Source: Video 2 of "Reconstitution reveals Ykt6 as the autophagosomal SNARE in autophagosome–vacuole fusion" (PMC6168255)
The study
The authors mix fractions prepared from budding yeast (Saccharomyces cerevisiae) in a test tube, namely crude vacuoles, an autophagosome-enriched fraction and a cytosolic extract with an energy supply, to study how autophagosomes fuse with vacuoles.

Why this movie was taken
It is the omission control for the basic assay, a reaction to which no cytosol was added; a companion movie shows a reaction with cytosol. Vacuoles carry Sna3-mCherry (shown magenta) and come from atg15Δ cells, which lack the lipase that breaks down autophagic bodies. Autophagosomes carry GFP-Atg8 (green) and come from starved ypt7Δ cells, which accumulate sealed autophagosomes. Standard reactions run about 2 h at 30°C and are then set in agarose for fluorescence imaging; the assay scores a mobile green dot inside a vacuole as fusion. Single panel, frames about 0.6 s apart, printed clock 0 to 12 s. The length of the scale bar is not stated for this movie (0.5 µm in the companion figure).

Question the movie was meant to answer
Without added cytosol, where are the green puncta relative to the vacuole, and how do they move over a few seconds?

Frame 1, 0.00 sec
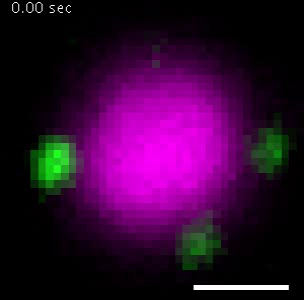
This is a cell-free version of the last step of yeast autophagy: a vacuole mixed with autophagosomes but given no cytosol. An autophagosome is a double-membraned vesicle. From other work, its outer membrane fuses with the vacuole using Ykt6 on the autophagosome, three partner SNAREs on the vacuole, the HOPS tether and the Rab GTPase Ypt7 (PMC6276844), and the inner vesicle drops into the lumen as an autophagic body. Ypt7 is needed on both membranes (PMC6464585), yet these autophagosomes come from ypt7Δ cells, so they must acquire it during the reaction, probably from the added cytosol. Because the vacuoles lack Atg15, a delivered body should survive as an intact GFP-Atg8 particle, free to jostle in the lumen. The experiment asks whether that happens without soluble cytosolic factors.

At this moment the vacuole appears as one rounded body filled with Sna3-mCherry, a cargo normally sorted into the lumen. Three GFP-Atg8 puncta, one clearly brighter than the others, sit around it, their centres about 1.4 to 1.5 times as far out as the edge where the vacuole's signal falls to half. The autophagosomes therefore look close to, or docked on, the vacuole but not fused. The blurred edge hides the exact membrane position, and a still image cannot separate tethering from chance proximity or sticking. Their motion is the test: attached particles should hold their places at the rim, while delivered bodies should roam inside.

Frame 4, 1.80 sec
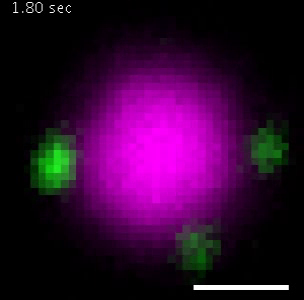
All three autophagosomes hold their places around the vacuole over these 1.8 seconds, which argues that they are outside it and held there. Each GFP-Atg8 punctum keeps the same neighbouring stretch of rim, shifting by less than a tenth of the scale bar with flickering outlines, and none crosses into the Sna3-mCherry-filled lumen.

A vesicle of a few hundred nanometres, free in watery fluid, should diffuse by roughly a micrometre or more in this time. The companion reaction with cytosol shows what that looks like: there a GFP-Atg8 body crosses much of the vacuole between one frame and the next and passes in and out of focus. The stillness here fits autophagosomes whose outer membranes have not fused, so their inner vesicles have not been released.

What holds them is less clear. Normal HOPS tethering bridges Ypt7 on the two membranes (PMC6464585), and ypt7Δ autophagosomes given no cytosol probably carry none, unless some passes across from the crude vacuoles, so a different contact or nonspecific sticking is at least as likely. The agarose could also immobilise particles outside the vacuole, although it should not restrain a body inside the lumen. The stillness therefore speaks against delivery more strongly than it speaks for docking.

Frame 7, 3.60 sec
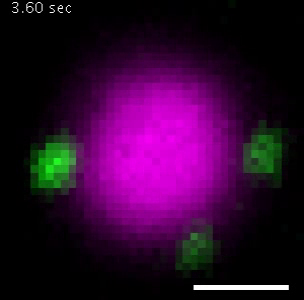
The system has not visibly changed: by 3.6 seconds all three autophagosomes still sit outside the main Sna3-mCherry-filled body of the vacuole, each beside the same stretch of rim. The one opposite the brightest punctum has shifted by about a twentieth of the scale bar, mostly alongside the vacuole and not toward it, which is no more than the frame-to-frame flicker and not an approach or entry. Doubling the observation time without any roaming strengthens the case that none has been delivered as a free autophagic body.

The arrangement as a whole also holds, which bears on what restrains it. Vesicles tethered to a fluid membrane might slide along it, and a vacuole afloat would probably tumble and carry them around. Neither happens here, so the agarose probably holds the vacuole and its neighbours together, leaving tethering possible but unproven. The Sna3-mCherry signal has dimmed by about 5% since the start, more likely from bleaching or focus than from loss of lumenal content, since the vacuole keeps its shape.

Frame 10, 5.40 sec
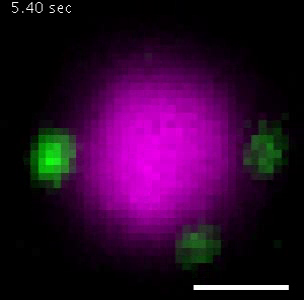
The autophagosomes remain undelivered through 5.4 seconds: all three GFP-Atg8 puncta keep their stations around the vacuole, and none enters the Sna3-mCherry-filled lumen. Their outlines and bright centres change only by the flicker seen between neighbouring frames, with no sustained approach or sliding along the rim.

In the standard assay the vesicles have about two hours to fuse before imaging. If that schedule was used here, these seconds mainly sample the reaction's outcome, and three particles still outside suggest that, at this vacuole, fusion did not proceed without cytosol. The missing component could act in loading Ypt7 onto the autophagosomes, which in related work depends on the Atg14-containing lipid kinase complex in the cytosol (PMC6276844), or in tethering, in priming the SNAREs or in fusion itself, and the movie cannot say which.

The centre of the vacuole looks brighter at 4.2 seconds, but its total Sna3-mCherry signal hardly changes then and has fallen by about 9% since the start. The flash is therefore a brief redistribution of cargo or noise on top of a slow decline that bleaching explains well; cargo loss remains unsupported.

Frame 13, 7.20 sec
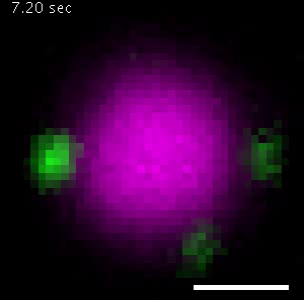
No delivery occurs between 5.4 and 7.2 seconds: all three autophagosomes stay at their own stretches of the vacuole rim, and no GFP-Atg8 particle appears in the Sna3-mCherry-filled lumen. The brightest one has a faint edge reaching about a pixel toward the vacuole, but its bright core does not follow, so this is flicker rather than the start of fusion or entry.

The two dimmer autophagosomes look more ragged, yet each signal stays in place and no piece moves away. That fits weak signal near the detection limit better than vesicles breaking up. Their lower brightness could mean less GFP-Atg8 or a position farther from focus, so it does not indicate a different stage of fusion.

After 7 seconds, a freely diffusing body would probably have explored much of the lumen, so continued stillness further supports the unfused reading, while leaving open whether tethers or agarose hold the vesicles.

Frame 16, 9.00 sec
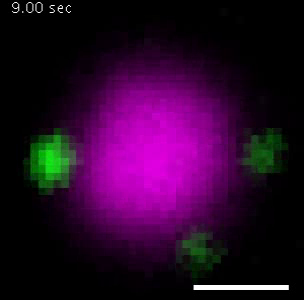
The autophagosomes remain unfused at 9 seconds: each GFP-Atg8 punctum is still beside the same stretch of vacuole, and none has entered the Sna3-mCherry-filled lumen. The brightest one wavers, coming slightly nearer the vacuole at 8.4 seconds and returning to its earlier distance by 9.0, so its faint inward edge at 7.2 seconds did not lead to entry.

The vacuole's Sna3-mCherry signal is less fixed. Its brightest part leans toward one side at 8.4 seconds and swings back by 9.0, while the three autophagosomes do not follow together. Mobile lumenal cargo or a slight wobble of the vacuole could cause this, but so could noise or focus, and a change that reverses within a second is weak evidence. If it is moving cargo, the lumen is fluid enough for a delivered body to move, which would make the stillness of the puncta more telling. It says little about what holds the autophagosomes outside, so tight docking remains unproven.

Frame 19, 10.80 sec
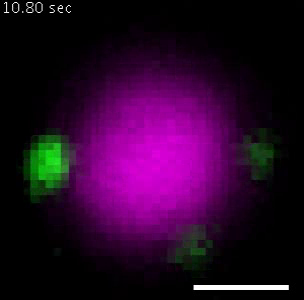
The three autophagosomes are still undelivered at 10.8 seconds: each GFP-Atg8 punctum keeps its place around the vacuole, and none enters the Sna3-mCherry-filled lumen. The brightest one's core shifts back and forth slightly, with no net movement inward.

The two dimmer autophagosomes look fainter and more broken at the end of this interval. The one opposite the brightest drops abruptly to little more than half its signal between 10.2 and 10.8 seconds, while the other falls less. Release into the lumen should instead have produced a GFP-Atg8 particle wandering inside, and none appears. The bright punctum does not fade alongside them, so uniform bleaching does not explain the sudden drop; a slight change in focus or tilt, exaggerated near the detection limit, is the likelier cause.

One alternative is that a delivered body stuck to the inner face of the vacuole membrane would also stay still. Position argues against it: all three puncta lie well beyond the vacuole's half-intensity edge, whereas the delivered body in the companion reaction stays within that edge even when it reaches the wall. The blur of this vacuole leaves a little doubt, but three unfused autophagosomes are the much better reading.

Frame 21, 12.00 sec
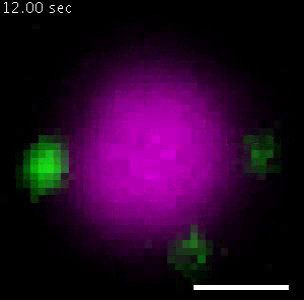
The autophagosomes end the movie undelivered: at 12 seconds each GFP-Atg8 punctum still sits beside its original stretch of vacuole, and none has roamed through the Sna3-mCherry-filled lumen. Of the two dimmer ones, the one nearer the brightest regains its earlier signal after a further dip, so its fading was fluctuation. The one opposite the brightest stays at little more than half its level before 10.8 seconds. Both remain in place, so a lasting small change of focus or tilt fits better than release, although loss of GFP-Atg8 from that vesicle cannot be excluded.

The brightest part of the Sna3-mCherry signal shifts toward one side at 11.4 seconds and is more even and slightly dimmer by 12.0. Since the start, vacuole and puncta have drifted together by about a tenth of the scale bar, so they move as one arrangement and none has approached.

For this vacuole, the absence of cytosol goes with stationary, peripheral autophagosomes, consistent with a block before the inner vesicle is released. In the companion reaction with cytosol, a GFP-Atg8 body roams inside a vacuole, which is the contrast this control was made for. One vacuole from each reaction does not show how often fusion occurs, so counts are still needed; whether these autophagosomes are tethered or merely held nearby stays open.

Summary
In this cell-free version of late autophagy, an autophagosome's outer membrane must fuse with the vacuole to release its inner vesicle into the lumen. From other work, this uses SNAREs, HOPS and Ypt7 on both membranes (PMC6276844, PMC6464585). The autophagosomes here come from ypt7Δ cells, so they probably depend on cytosol for Ypt7. Atg15-deficient vacuoles should keep a delivered body intact, so fusion should leave a GFP-Atg8 particle roaming inside.

Here, without cytosol, three GFP-Atg8 puncta sit just outside one Sna3-mCherry-filled vacuole at 0 s and keep their stations through 3.6, 7.2, 9.0 and 12.0 s. The two dimmer puncta flicker and fade without leaving, and the brightest one's inward edge at 7.2 s leads to no entry. By 12 s all three have shifted about a tenth of the scale bar the same way, with the vacuole, so the arrangement is preserved. The autophagosomes are therefore very probably unfused. Because imaging normally follows about two hours of reaction, the seconds shown probably sample its outcome. Tethering, nonspecific sticking or agarose could hold them.

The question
Without added cytosol, the green puncta lie just outside the vacuole's edge and stay there. From frame to frame they shift by about a tenth of the scale bar or less, plus a small shared drift by 12 s, and none roams through the lumen. The frames at 0, 3.6, 7.2, 9.0 and 12.0 s show this. In the companion reaction with cytosol, the delivered body moves up to about 1.3 scale bars between frames and goes in and out of focus.

The movie answers the question clearly for position and motion at this vacuole. It also argues well that fusion failed: the puncta centres lie about 1.4 times as far out as the vacuole's half-intensity edge, whereas the companion's delivered body stays within that edge. The blurred edge leaves a little doubt about a body stuck beneath the membrane, and one focal view cannot prove docking. Whether cytosol is required needs counts across many vacuoles with and without it.

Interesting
Three autophagosomes border one vacuole. Contacts might form on the purified membranes without cytosol, leaving a later step blocked, but ordinary HOPS tethering should be weak if these autophagosomes lack Ypt7. Confidence is low, since crowding or agarose could do the same. Test by counting contacts against randomised positions, with HOPS inhibited or Ypt7 supplied, before embedding.

One punctum stays much brighter than the others. It could be a larger autophagosome, one carrying more Atg8, or a cluster. The difference is clear in these frames, but its cause is uncertain because the others may be out of focus. One of the dim puncta also drops to little more than half its signal at 10.8 s and stays there while the bright one holds, which fits a focus or tilt change but is not proven. Test with z-stacks and correlative electron microscopy.

Sna3-mCherry falls almost steadily, by about 20% over 12 s, with brief flashes in its brightest part that barely change the total. The vacuole in the companion reaction dims at a similar rate, so bleaching is the likeliest cause and a leak linked to the missing cytosol is unlikely; the vacuole also keeps its shape, and Sna3 is a membrane protein, probably carried on lumenal vesicles. Test with varied exposure and a soluble lumenal dye.

